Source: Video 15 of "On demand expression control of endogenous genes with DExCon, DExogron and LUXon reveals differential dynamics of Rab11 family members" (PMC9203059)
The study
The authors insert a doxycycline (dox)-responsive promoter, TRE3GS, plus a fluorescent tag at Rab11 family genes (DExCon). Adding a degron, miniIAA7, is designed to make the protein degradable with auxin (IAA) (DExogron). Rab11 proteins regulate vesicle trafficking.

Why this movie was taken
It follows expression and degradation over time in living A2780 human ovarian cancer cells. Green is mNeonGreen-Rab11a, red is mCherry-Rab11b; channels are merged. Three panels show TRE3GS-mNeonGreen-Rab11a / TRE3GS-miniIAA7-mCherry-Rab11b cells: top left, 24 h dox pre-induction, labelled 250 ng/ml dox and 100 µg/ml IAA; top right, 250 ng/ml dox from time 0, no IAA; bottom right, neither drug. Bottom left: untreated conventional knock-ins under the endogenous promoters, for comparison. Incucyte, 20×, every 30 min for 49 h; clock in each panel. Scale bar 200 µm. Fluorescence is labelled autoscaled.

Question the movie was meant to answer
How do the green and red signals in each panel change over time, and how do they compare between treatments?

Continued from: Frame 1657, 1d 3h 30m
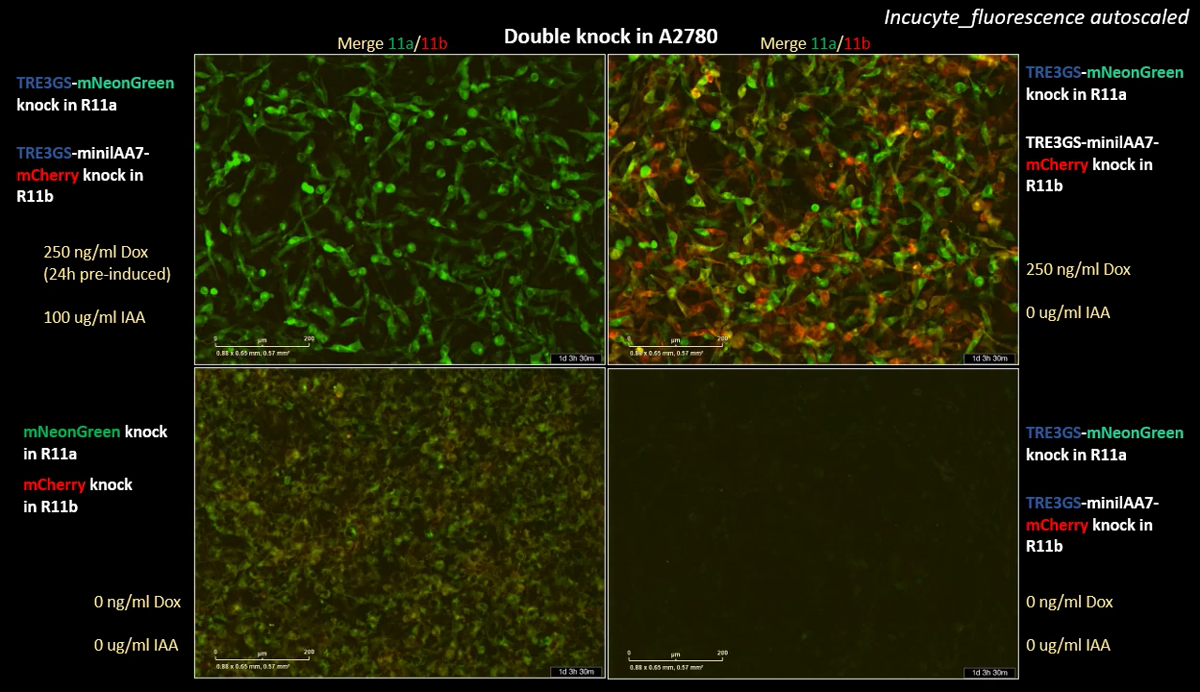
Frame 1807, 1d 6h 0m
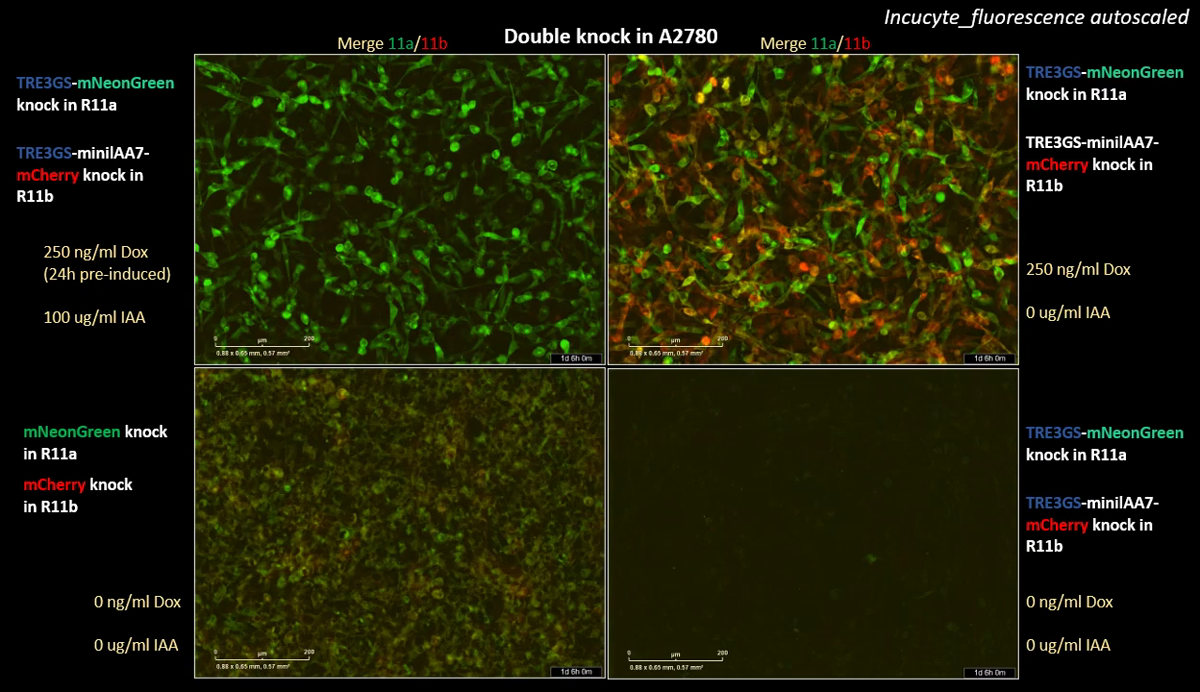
The induced cells are now approaching a true plateau. Without auxin, Rab11b gains only about 5% above background between 27.5 and 30 h, a clear slowing, and Rab11a has stopped rising, so synthesis is coming close to balancing degradation and dilution. Rab11a-rich, Rab11b-rich and mixed cells move and change shape. A small group of compact cells bright for both tags stays together throughout. They may be related cells sharing a high-expression state, although their compactness could also concentrate the signal.

Under auxin, only a few faint mCherry bodies remain after 30 h while Rab11a persists. Several rounded cells have a darker centre inside a Rab11a-bright rim, probably the nucleus surrounded by Rab11-containing cytoplasm and membranes. Such cells would look like the earlier ring-like bodies when crowded together.

Without dox, the lone faint mNeonGreen cell can be followed at 29, 29.5 and 30 h in almost the same place, changing shape between frames. It is probably the same living, slightly leaky cell as before. Endogenous-promoter cells keep both tags.

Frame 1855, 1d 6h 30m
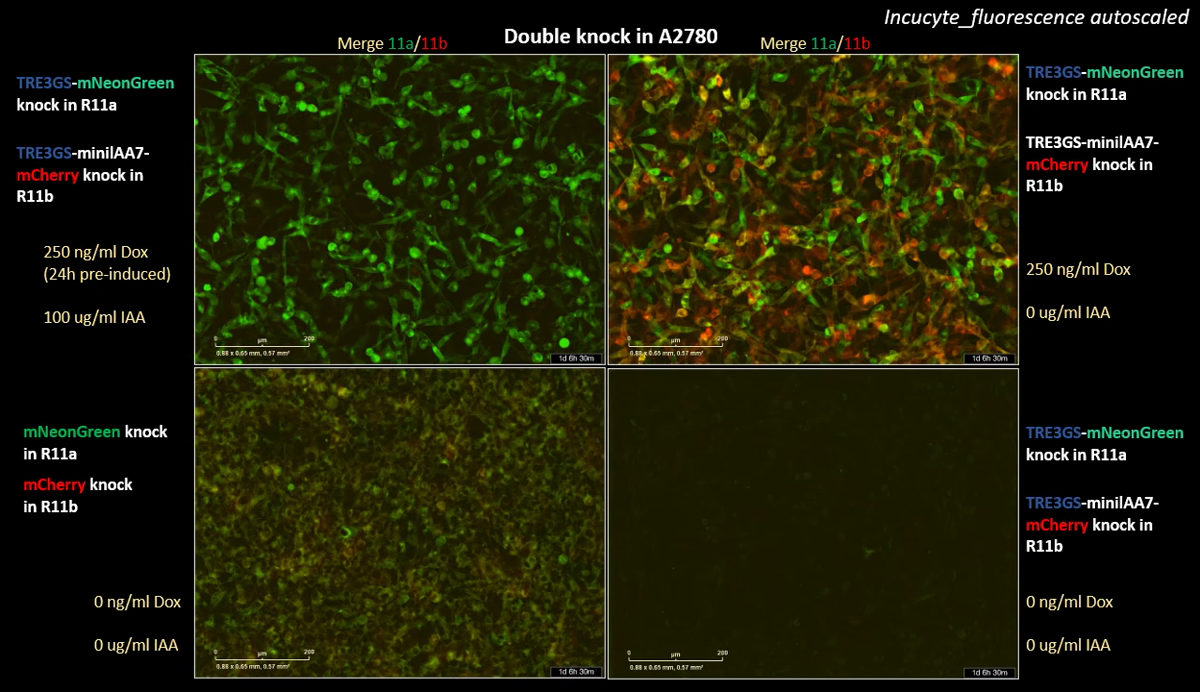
The induced cells hold their Rab11 balance over this single half-hour step. Without auxin, cells shift position and change shape, but Rab11a-rich, Rab11b-rich and mixed cells stay intermingled with no clear net change in either protein. Half an hour is enough for cells to migrate, but apparently too short to alter protein pools set by hours of synthesis, degradation and dilution. The compact group bright for both tags remains together, though its cells rearrange slightly.

Under auxin, Rab11b is still absent from nearly all cells and Rab11a persists in elongated and rounded cells. One Rab11a-bright cell that was teardrop-shaped at 30 h is now fully round.

Without dox, the faint mNeonGreen cell is in nearly the same place with a new outline, as expected of a living, slightly leaky cell, while its neighbours stay nearly dark. Among the endogenous-promoter cells, one curved, mNeonGreen-bright body stands out around a dark centre. It may be a cell changing shape or a dying one, and says little about Rab11a expression in the population.

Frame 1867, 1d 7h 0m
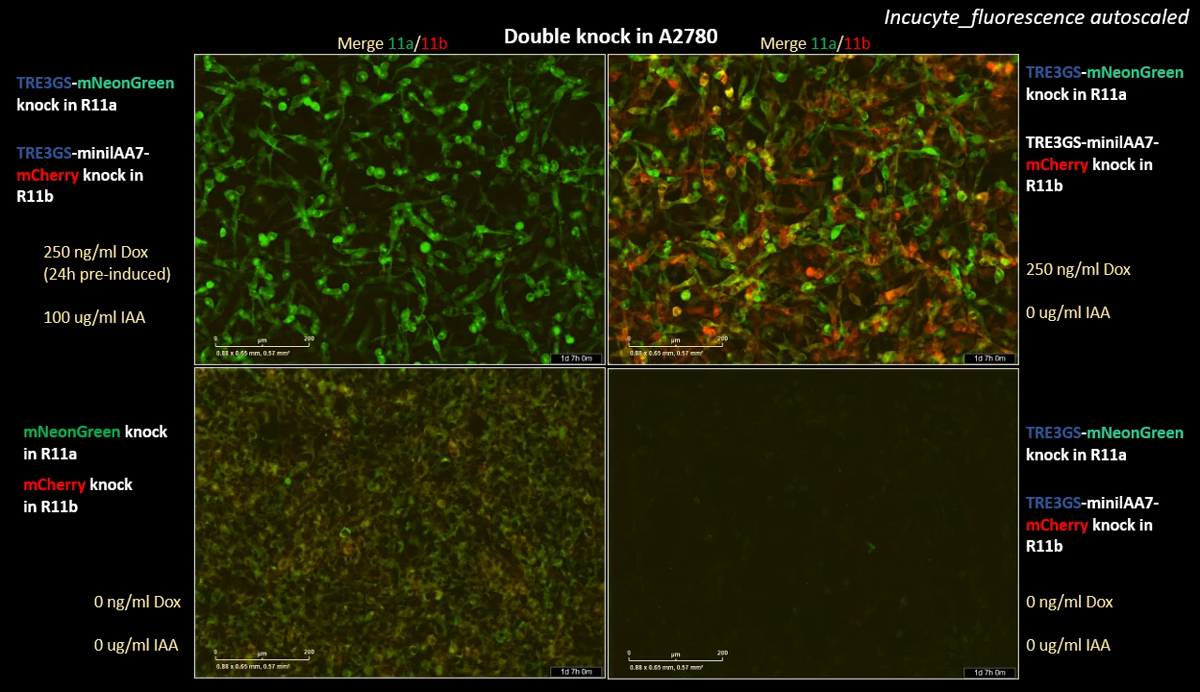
The auxin-treated cells probably keep dividing with Rab11b almost gone. The bright cell that had become fully round at 30.5 h is replaced at 31 h by two smaller round bodies flanking its former position. Each carries about half of its mNeonGreen-Rab11a, and together they account for all of it. That fits a mitotic cell completing cleavage within half an hour and sharing its Rab11a between daughters, although a second cell moving in cannot be fully excluded. In other cells Rab11 and its effector FIP3 travel on recycling endosomes into the furrow and midbody (PMC3310825), so remaining Rab11a may be sufficient here. Division would also dilute stable Rab11a, so its steady level across the field hints that dox-driven synthesis continues.

Without auxin, the Rab11a/Rab11b mosaic and the compact group bright for both tags persist, with no net rise. The faint cell without dox remains in place, further supporting rare leak. Among the endogenous-promoter cells, the curved mNeonGreen-bright body is now more ring-like, its fate unresolved.

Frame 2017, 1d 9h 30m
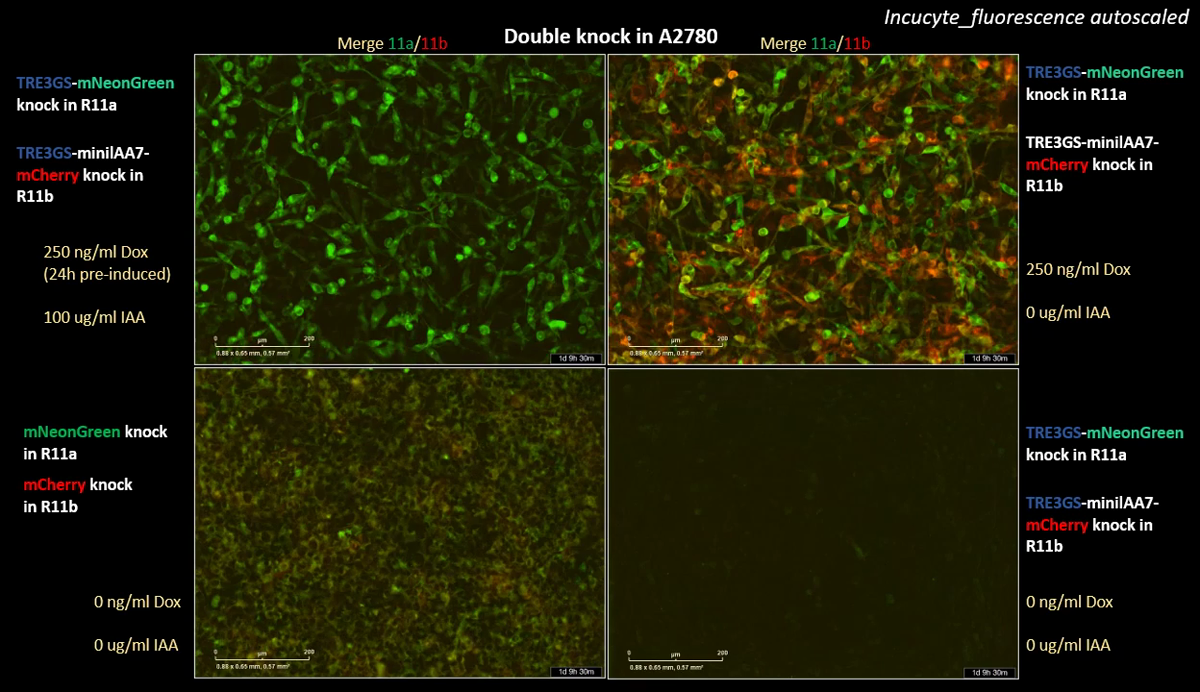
The induced cells hold their Rab11 balance through 33.5 h of dox while continuing to rearrange, and Rab11b reaches its highest level at about 32 h. Without auxin, some cells draw into denser strands and star-like clusters, with clearer gaps between them, probably through migration and cell-cell contact. Rab11a-rich and Rab11b-rich cells both join these, so clustering does not sort them by expression. One strongly Rab11a-rich spindle cell shortens to an oval by 33 h, keeping its bias as its shape changes; this supports a cell-intrinsic imbalance rather than a brightness effect of thickness alone. A pair of bright, round Rab11a-rich cells appears nearby at 32.5–33 h, possibly daughters, but no cleavage can be traced.

Under auxin, the two small bodies left by the dividing cell stay as a touching, Rab11a-bright pair, as daughters would. Rab11b remains absent from nearly all cells, so the selective depletion holds.

Without dox, the faint cell has become more elongated, further evidence that it is alive and slightly leaky. Among the endogenous-promoter cells, the ring-like mNeonGreen body swells to a round one at 31.5 h and then breaks into ragged pieces, so it was probably a dying cell.

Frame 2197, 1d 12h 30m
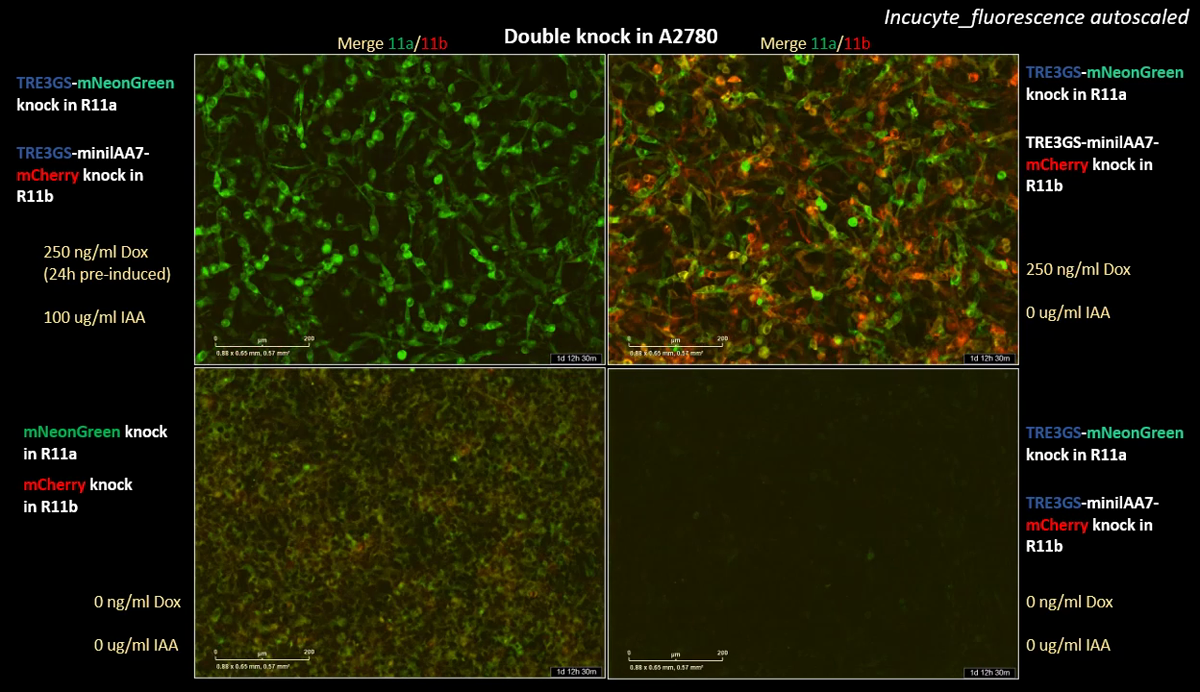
The induced cells keep Rab11b steady through 36.5 h of dox, but Rab11a slips: without auxin its signal falls by roughly 15% above background after about 34 h. Loss or dilution of Rab11a may now slightly exceed synthesis, though flattening or stacking of crowded cells could also dim it. Rab11a-rich, Rab11b-rich and mixed cells stay intermingled. The strands that had formed loosen and rearrange as cells migrate, so these contacts are temporary rather than a settled architecture.

One Rab11a-rich cell rounds up early and stays compact for about 2.5 h with no visible cleavage, while the Rab11a-rich spindle cell close by shortens and is itself round by about 36 h. Such neighbouring round cells can arise by separate rounding as well as by division, so paired round cells are not proof of daughters.

Under auxin, Rab11b stays confined to a few faint bodies while Rab11a holds steady in elongated and rounded cells, so depletion holds beyond 36 h. Without dox, the leaky cell is probably the one now compact again near its earlier place; its neighbours stay nearly dark. Endogenous-promoter cells keep both tags.

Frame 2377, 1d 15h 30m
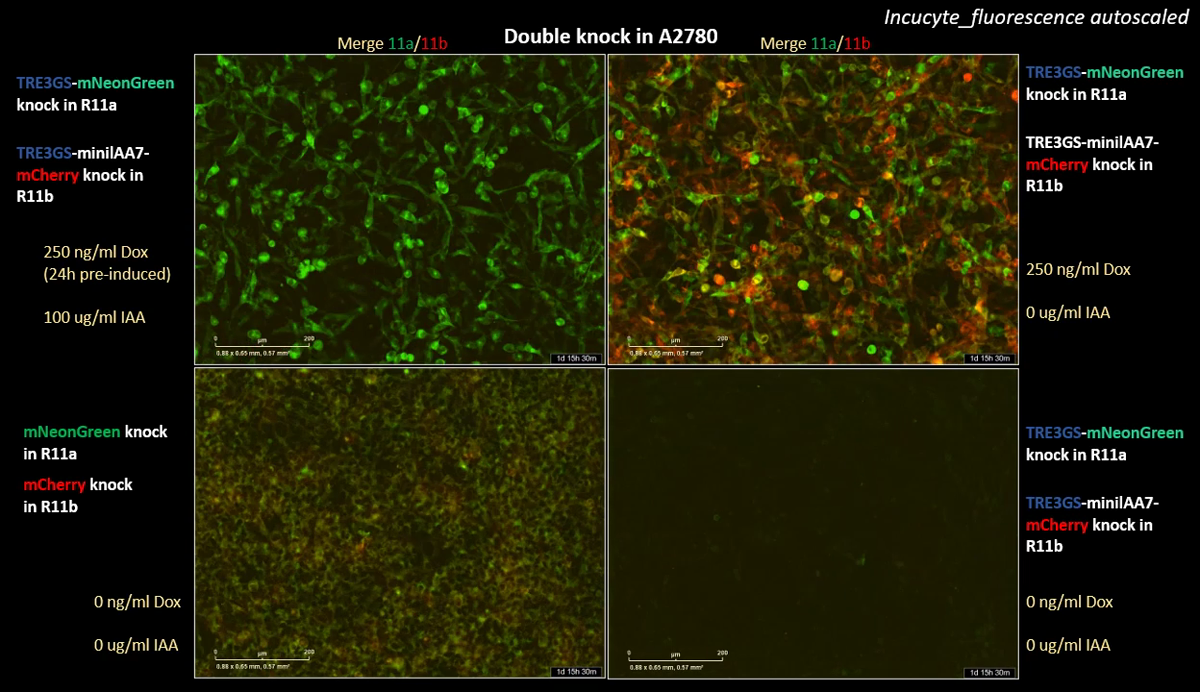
The induced cells hold their overall Rab11 balance through 39.5 h of dox, while individual cells change shape. Without auxin, two bright, Rab11a-rich cells stay compact for almost the whole interval and barely move, although spread neighbours keep migrating. One is the cell that had already rounded by about 34 h, so it has stayed compact for more than 5 h without visible cleavage; it pushes out a short process at about 37 h and is fully round from 38 h. The other is the former spindle cell, round since about 36 h. That is long for normal mitosis, making mitotic arrest, dying or weak adhesion likelier. More cells also round up in the lower part of this field by 39.5 h, Rab11b-rich and mixed ones among them, perhaps as crowding increases, so rounding is not confined to one Rab11 bias.

Under auxin, Rab11b remains absent from nearly all cells while Rab11a persists in spread and rounded cells, so selective depletion still holds. Without dox, the leaky cell still stands out faintly from its dark neighbours. Endogenous-promoter cells keep both tags.

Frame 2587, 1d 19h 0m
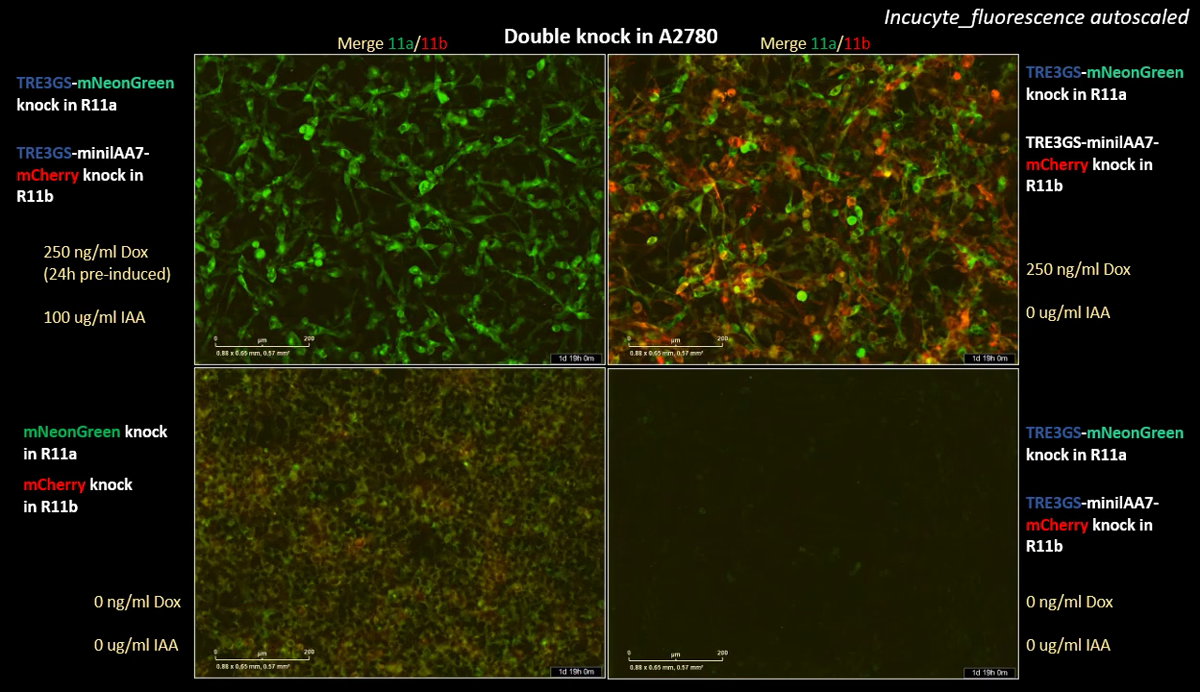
The induced cells keep their Rab11 balance through 43 h of dox, and much of their earlier rounding now reverses. Without auxin, several Rab11b-rich and mixed cells that had rounded in the lower part of the field elongate again from about 17 h on the day-1 clock, joining a dense cluster with spindle-like extensions. These cells are therefore alive, and their rounding was probably a temporary loss of spreading or mitosis rather than death. The two bright, Rab11a-rich round cells behave differently: both stay compact and nearly stationary, one now for about 9 h and the other for nearly 7 h, further favouring arrest, dying or poor adhesion over normal mitosis.

Under auxin, Rab11b remains absent from nearly all cells, yet many Rab11a-positive cells look more elongated, with long thin processes linking some into strands. Cells lacking detectable Rab11b can evidently still spread and extend.

Without dox, a few scattered cells are barely above background, consistent with minimal leak. Endogenous-promoter cells keep both tags.

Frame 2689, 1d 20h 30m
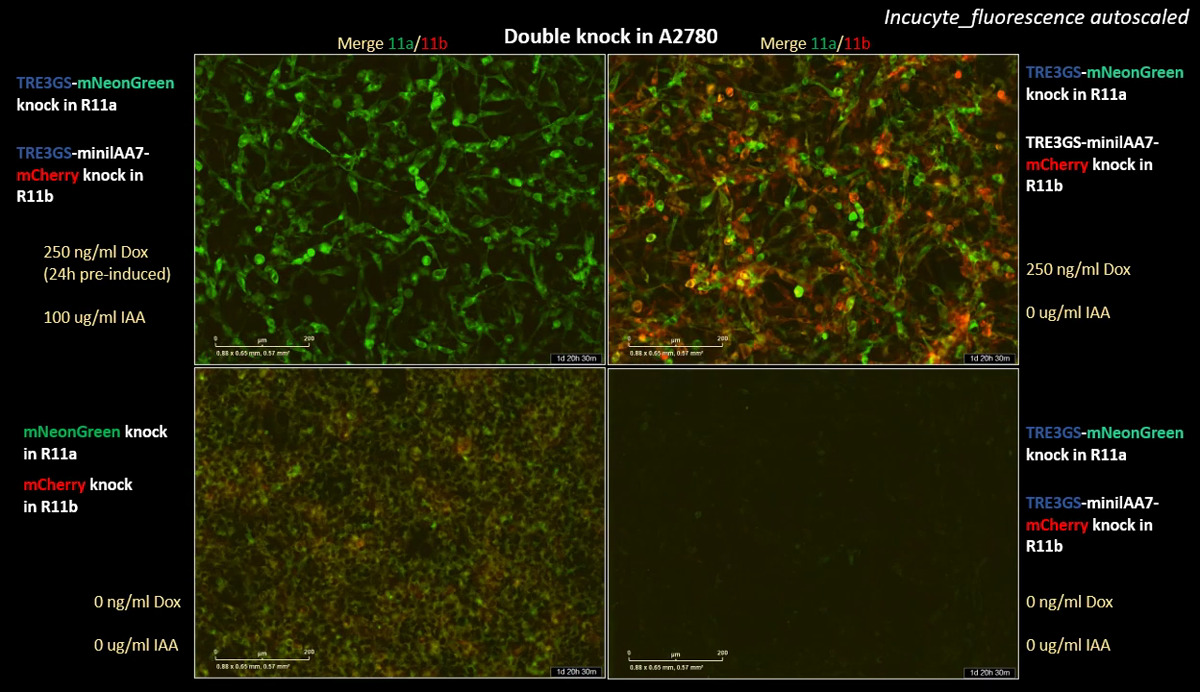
The induced cells hold their Rab11 balance through 44.5 h of dox, with cell movement the main change. Without auxin, Rab11a-rich, Rab11b-rich and mixed cells still intermingle, and the dense cluster bright for both tags persists as its extensions rearrange. Both long-rounded, Rab11a-rich cells are still intact and compact, one for more than 10 h and the other for about 8 h. Beside the second lie an elongated Rab11a-rich neighbour, already there hours earlier, and a cell that contracts against it. The group of bright bodies there is therefore made of neighbours, and the rounded cell has neither divided nor broken up.

Under auxin, Rab11b remains absent from nearly all cells. Rab11a persists in cells that still extend long processes and swap contacts, so their motility continues after nearly two days of auxin.

Uninduced cells stay nearly dark. Endogenous-promoter cells keep both tags; a few larger, rounded cells stand out, perhaps enlarged or only more spread than their crowded neighbours.

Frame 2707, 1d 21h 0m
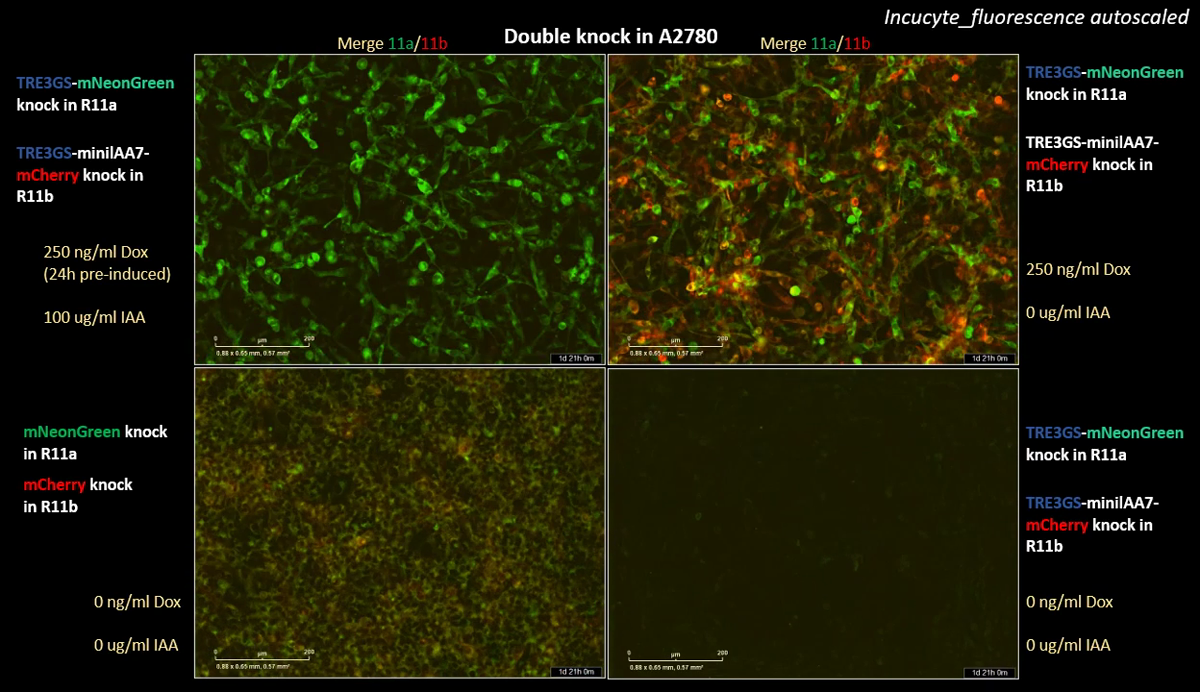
The induced cells hold their Rab11 balance over this half-hour, as expected if their protein pools turn over much more slowly than the cells move. Without auxin, Rab11a-rich, Rab11b-rich and mixed cells shift and reshape with no net change in either protein, and the dense cluster bright for both tags stays together. The long-rounded Rab11a-rich cell beside it remains compact and nearly stationary, which still favours arrest, dying or poor adhesion. The second long-rounded cell is also unchanged, while the elongated and contracted neighbours touching it rearrange slightly; all keep their Rab11a, so none is visibly breaking down.

Under auxin, Rab11b remains absent from nearly all cells. Rab11a-positive cells keep changing shape, and some of the long, thin processes seen half an hour ago are now shorter or lost, so these extensions are probably dynamic.

Uninduced cells stay nearly dark. The larger, rounded endogenous-promoter cells are mostly less distinct now, so a passing change of shape or focus is likelier than lasting enlargement.

